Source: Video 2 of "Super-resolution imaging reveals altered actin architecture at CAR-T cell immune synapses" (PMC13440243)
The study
The authors image the actin cytoskeleton of T cells carrying chimeric antigen receptors (CARs) against CD19 and/or CD22, and of untransduced T cells, as they contact and are activated on glass-supported lipid bilayers that imitate a target cell surface.

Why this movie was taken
Most of their data are fixed snapshots, so they also filmed live cells. This is a Jurkat T cell (human line) transduced with the CAR constructs, on a bilayer carrying CD19 and CD22 (the CAR antigens) plus the adhesion protein ICAM-1. Companion movies show untransduced cells, and CAR cells stimulated through the T cell receptor. Greyscale is SiR-actin, a live dye for F-actin; brighter means more F-actin. Single panel, basal plane where the cell meets the bilayer, spinning disk super-resolution (SoRa), deconvolved, 37°C. The printed clock, read as min:s, runs 00:00 to 09:00; images were acquired every 10 s, but this file has 28 frames, about 20 s apart by the clock. Scale bar 5 µm.

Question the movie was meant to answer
How do F-actin organisation and the outline of the cell at the bilayer change, if at all, over time when the CAR meets its antigen?

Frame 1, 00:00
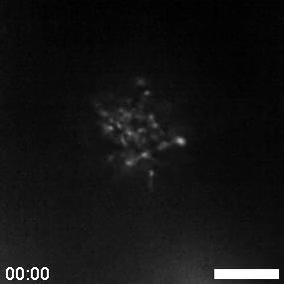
The T cell is just beginning to touch the bilayer, through scattered actin-rich points rather than an organised synapse. SiR-actin marks many small F-actin puncta in a patch about 5 µm across. A few outlying foci lie beyond it, one brighter at the end of a short strand and another with a thin tail, probably the tips or sides of microvilli and filopodia probing the surface. No continuous rim or lamellipodium surrounds the patch, so spreading has barely started, although only F-actin near the bilayer is seen and the true membrane edge may lie further out.

The bilayer offers CD19 and CD22 to the CARs and ICAM-1 to the integrin LFA-1. CAR engagement brings antigen-binding domains to CD19 or CD22 and signals through intracellular ITAMs, usually those of CD3ζ, to kinases such as Lck and ZAP-70. In T cells triggered through their own receptor, such signalling drives WAVE2–Arp2/3 to build a branched actin ring that spreads the cell, flows inward, and leaves an actin-poor centre for secretion, while WASP supports actin foci and formins build arcs where myosin II pulls. The movie asks whether CAR signalling builds and maintains the same architecture and a round outline, or something less orderly.

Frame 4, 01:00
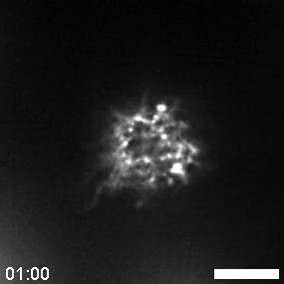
The T cell has gone from probing to building a contact: within a minute its scattered actin points give way to a continuous F-actin meshwork. The contact first becomes a small, angular patch drawn out into spikes, then fills in and widens to roughly 6.5-7 µm, with the strongest brightening in the last 20 s. That sequence fits filopodia or microvilli gaining footholds before branched, probably Arp2/3-driven, actin fills between them. CAR signalling and LFA-1 adhesion could both contribute, and some brightening may simply be cortex settling into the focal plane.

The mesh holds intense foci and several actin-poor gaps, the largest about 1.5 µm across near the middle, but not one cleared centre within a smooth ring. The foci may be WASP-dependent assembly sites at engaged receptors, though SiR-actin alone cannot show that. The edge stays ragged and spiky, and one long protrusion has become thin and curved, perhaps losing tension or adhesion as the cell body spreads.

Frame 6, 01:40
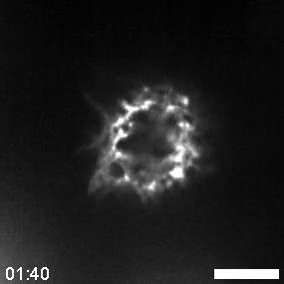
The T cell now shows F-actin concentrated in a ring around a darker middle, but whether its base has really been cleared is uncertain. Most of the change happens in the first 20 s, when the central mesh and its foci vanish. By 01:40 the gap is about 4.5 by 3.5 µm, while the contact has grown to roughly 8-9 µm. In cytotoxic T cells, cortical actin does fall across the synapse within a minute of contact (PMC4448150), so continued branched assembly at the periphery with central disassembly, perhaps by cofilin, is one explanation. The other is that the cell body settles past a fixed focal plane, which would then cut the side cortex as a ring around the cell interior. The middle fades to a smooth haze still about twice as bright as the surroundings, as out-of-focus F-actin would, which favours this second contribution.

The ring is a thick, uneven chain of foci, with the largest focus nearly stationary throughout, suggesting a persistent assembly or adhesion site. A second, round gap of about 1.2 µm opens off-centre, beside a faint sheet that extends to a pointed corner. Fine spikes persist on that side, so spreading is locally uneven and the outline is still not round.

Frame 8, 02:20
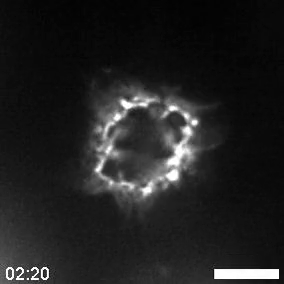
The T cell goes on spreading as its F-actin sorts into two zones at this plane: a narrower, beaded ring around a widening dark middle, and a faint sheet reaching beyond it. The ring's typical radius grows from about 2.7 to 3.2 µm and its wall thins slightly. The wall between the small off-centre gap and the main one thins to a strand by 02:00 and is nearly gone by 02:20, so the dark area reaches about 6 µm across. A second pocket sharpens on the opposite side, still partly screened by hazy actin. Local filament loss could merge the gaps in this way. However, the middle keeps losing fine texture while retaining a smooth glow, so a cell sinking through the focal plane, its cortex cut at a wider level, would look much the same; true basal clearing is not established.

Outside the ring, a feathery fringe at 02:00 broadens into thin sheets, filling the side where spikes stood, while new fine spikes appear opposite. This suggests Arp2/3-driven lamellipodial spreading. The ring's straighter segments and sharp corner may reflect formin- and myosin-based tension between anchored points, though myosin is not imaged. The largest focus still barely moves, and the outline remains irregular.

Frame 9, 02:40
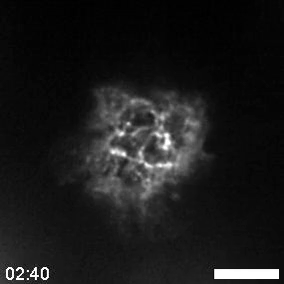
The T cell's base now appears as a network of F-actin strands inside a broad sheet, not a single beaded ring; the switch is so abrupt that it is probably mainly a change of focal plane rather than a collapse of the ring. Within 20 s nearly every strand, focus and gap is replaced, and the out-of-focus glow of a separate cell beyond the contact falls by about 40%. Both would follow if the view moved down toward the bilayer, exposing basal actin that had been hidden below the earlier plane. Real remodelling during the same 20 s cannot be excluded, but neither ring contraction nor inward sweeping by myosin II is shown.

At this level, strands and short arcs, some meeting at junctions, outline separate gaps of about 1-2.5 µm in a central area roughly 5 µm across. Bundling or crosslinking of filaments probably makes the strands, while Arp2/3 assembly probably supplies the dimmer, granular sheet around them. The sheet gives an irregular contact about 10 µm wide, little different from 20 s before, so the cell did not spread suddenly. The long-lived largest focus is absent here, perhaps because it lay in cortex above the base.

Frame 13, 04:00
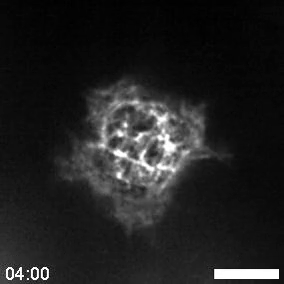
The T cell holds and reinforces its compartmented basal actin network rather than opening one cleared centre. The long, nearly straight strand, its branches and the gaps they enclose stay almost in place for 80 s; flow at 0.1 µm/s, a rate typical of T-cell lamellipodia, would have carried them about 8 µm, so this core is not being swept inward. Such slow change also makes it more likely that the sudden switch before 02:40 was largely a change of focal plane.

F-actin builds up in the core, by roughly a third, while the outer sheet brightens little. The gain is strongest in the mass beside the oval gap, which narrows. From 03:20, a curved bundle strengthens along one flank and by 03:40 joins existing strands, enclosing part of the network. Continued assembly probably outpaces turnover here, while myosin tension could keep the strands straight; neither is measured.

Beyond this core, faint sheets advance and withdraw unevenly. A lobe fills in after 03:20, while the neighbouring edge straightens toward a tapered protrusion, suggesting local pulling between adhesions. The outline remains angular, so a stable core has not produced round, even spreading.

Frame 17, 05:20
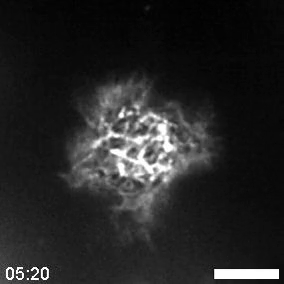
The T cell reinforces the F-actin scaffold at the middle of its synapse and subdivides its gaps further, moving away from one open centre. The long strand stays almost in place and becomes brighter and more continuous, with little change in its width of about 0.3 µm, while separate foci above it link into a second strand that, by 05:20, continues into the flank sheet. The upper gaps and the oval gap become smaller or crossed by filaments. The core gains F-actin while the outer sheets do not, so local assembly and bundling probably outpace disassembly there, with myosin pulling a possible contributor.

Stability is selective: the arc that enclosed the upper core breaks into foci from 04:20, and parts of that border re-form about 1 µm further inward.

At the edge, sheets remodel separately. By 05:00 a broad sheet has replaced the tapered protrusion, consistent with Arp2/3 filling between footholds, while the lower lobe thins to spiky remnants. One flank briefly forms a sharp rim at 04:40, then frays into points. Spreading remains lobed and uncoordinated.

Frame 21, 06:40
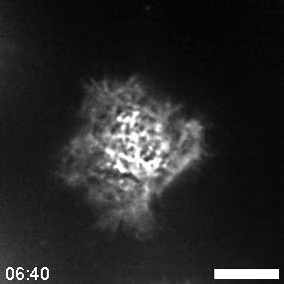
The T cell now begins to break its central scaffold into a finer, beaded F-actin mesh instead of reopening a cleared centre. The two main strands hold until about 06:00, the upper one still reaching into the flank sheet. Over the next 40 s, the upper strand loses that extension and breaks into foci. The lower one stays continuous to 06:20 and only starts to separate, almost in place, by 06:40. Puncta enter the oval gap, and the bright core narrows as its side extension goes but keeps about the same area, so F-actin is rearranged rather than lost. Severing of bundles, perhaps by cofilin, alongside new Arp2/3-dependent foci would fit; the edge spikes stay crisp, so focus loss alone is unlikely. The strand reinforcement seen up to 05:20 was therefore temporary.

The periphery rebuilds independently. The thinned lower lobe refills into a broad sheet, and a sheet filling the neighbouring flank gains a straight rim about 4-5 µm long by 06:40, separated from the core by dimmer actin. The rim may be a tensed bundle between adhesions. Deep notches still divide the lobes, so the outline remains irregular.

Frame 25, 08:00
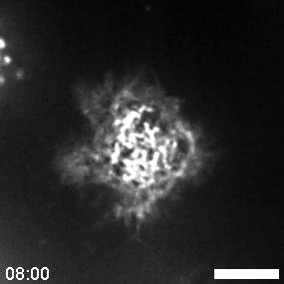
The T cell first finishes breaking up its central strands, then re-coarsens the F-actin, without clearing the centre. By 07:20 the old lower strand is in separate pieces and the mesh is at its finest. After that, pieces link into short, branching strands, and by 08:00 these form a bright labyrinth about 5 by 6 µm across, pierced by small gaps. The largest, about 1 µm wide, opens at the upper border by 07:40. The beaded mesh I described at 06:40 was therefore a passing state, and foci probably merge by renewed assembly and crosslinking; slight changes in sharpness could exaggerate the contrast.

The straight flank rim frays by 07:20. By 08:00 a curved bundle about 4 µm long stands roughly 1 µm inside the old edge, separated from the core by dim actin, with a faint fringe beyond. This resembles a formin- and myosin-dependent arc, but covers only one flank.

The sheet between the left and lower lobes withdraws, deepening a notch, while the lower lobe shortens to spikes. Bright foci appearing nearby from 07:20 are probably another cell's first contacts.

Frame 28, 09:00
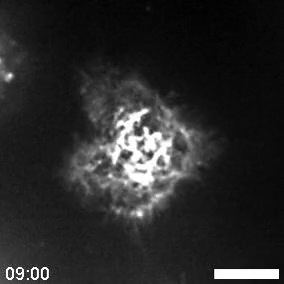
The T cell ends the movie consolidating its central F-actin, with no opening of the centre. Over this minute the labyrinth's strands thicken and join: loose strands on the flank side merge into one oblique bundle, the lower part becomes a solid block, and fewer, cleaner gaps remain. The main pattern stays in place, so local assembly and crosslinking fit better than inward sweeping, though display saturation may exaggerate the thickening.

At the periphery, the flank arc dims, especially its lower part, while a spiky sheet extends beyond it, so this arc was also temporary. Mostly after 08:40, a sheet fills the notch between the left and lower lobes, probably through Arp2/3-driven spreading between footholds; the notch above the left lobe persists. Faint F-actin now surrounds the neighbouring foci, supporting another cell's arrival.

In this cell, CAR-antigen contact thus produced no lasting ring around a cleared centre. The ring seen at 01:20-02:20 may largely have been cortex above the base; from 02:40 onward the base kept an actin-filled, continually remodelled core and a lobed outline.

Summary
The T cell turns contact with CD19, CD22 and ICAM-1 into an F-actin-built synapse, probably through CAR and LFA-1 signalling to Arp2/3, with formins, myosin II and cofilin as likely but unseen partners. It first touches through scattered actin foci (00:00) and fills these into a meshwork by 01:00. A beaded ring around a dark middle then appears and widens (01:20-02:20). At 02:40 a network of strands and a broad sheet replaces it, most likely because the view moved closer to the bilayer, so the ring may have been cortex above the base. From then on the basal centre stays actin-rich. Its F-actin roughly doubles by 06:00 while the outermost sheet stays equally dim. Strands brighten in place (04:00-05:20), break into a mesh that is finest at 07:20, then coarsen into a dense labyrinth (08:00-09:00). Around it, sheets and spikes advance and withdraw as separate lobes. The contact is about 10 µm across by 02:40 and 11 µm at 04:00 and 09:00, so later remodelling redistributes a spread contact more than it enlarges it. Local assembly, bundling and severing explain this better than steady inward flow.

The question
In this cell, F-actin organisation changes continually, no lasting ring with a cleared centre forms, and the outline never becomes round: it stays angular, lobed and notched at 04:00, 06:40 and 09:00. The early part answers less than it seems to, because the glow of a separate cell drops by about 40% exactly when the ring disappears, as a focal-plane change would cause. In the companion movies, an untransduced cell and a CAR cell stimulated through the T cell receptor reach about 15-16 µm, with a continuous, rounder sheet by 03:00-04:20. Both have ragged or indented edges later, and the receptor-stimulated CAR cell also keeps thick central actin, so neither feature alone marks CAR-antigen contact. Smaller, lobed spreading from early on is the clearest difference. With one cell per condition, different ligands and no CAR, antigen or calcium signal, this cannot yet be assigned to CAR signalling. In other work, CAR synapses show only partial F-actin clearance and diffuse LFA-1 (PMC9694822), which agrees with this pattern.

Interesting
First, the centre gains F-actin for minutes, and the final dense core lies roughly over the first contact patch. In cytotoxic T cells, granules are released where actin is sparse and actin recovers once secretion has occurred (PMC4448150). A persistently filled centre might therefore obstruct secretion, or granules might use its small gaps. I am confident of the gain after 02:40, unsure whether the base was ever cleared before. Z-stacks of actin with labelled CAR or antigen and lytic granules would test both.

Second, the core mesh becomes finer from 02:40 to 07:20 and then coarsens to 09:00, a single reversal rather than a rhythm. Bundling may overtake severing late, perhaps with a change in calcium signals; one cell is weak evidence and display saturation contributes. Longer movies with a calcium reporter, plus Arp2/3, formin or cofilin perturbation, would help.

Third, lobes refill and withdraw independently, and straight rims or arcs form on one flank only. Adhesion and tension may be local, preventing a full actomyosin ring. I am fairly sure of the uncoordinated edge, less so of its cause. Imaging LFA-1 and myosin II, varying ICAM-1 and inhibiting myosin would test it.

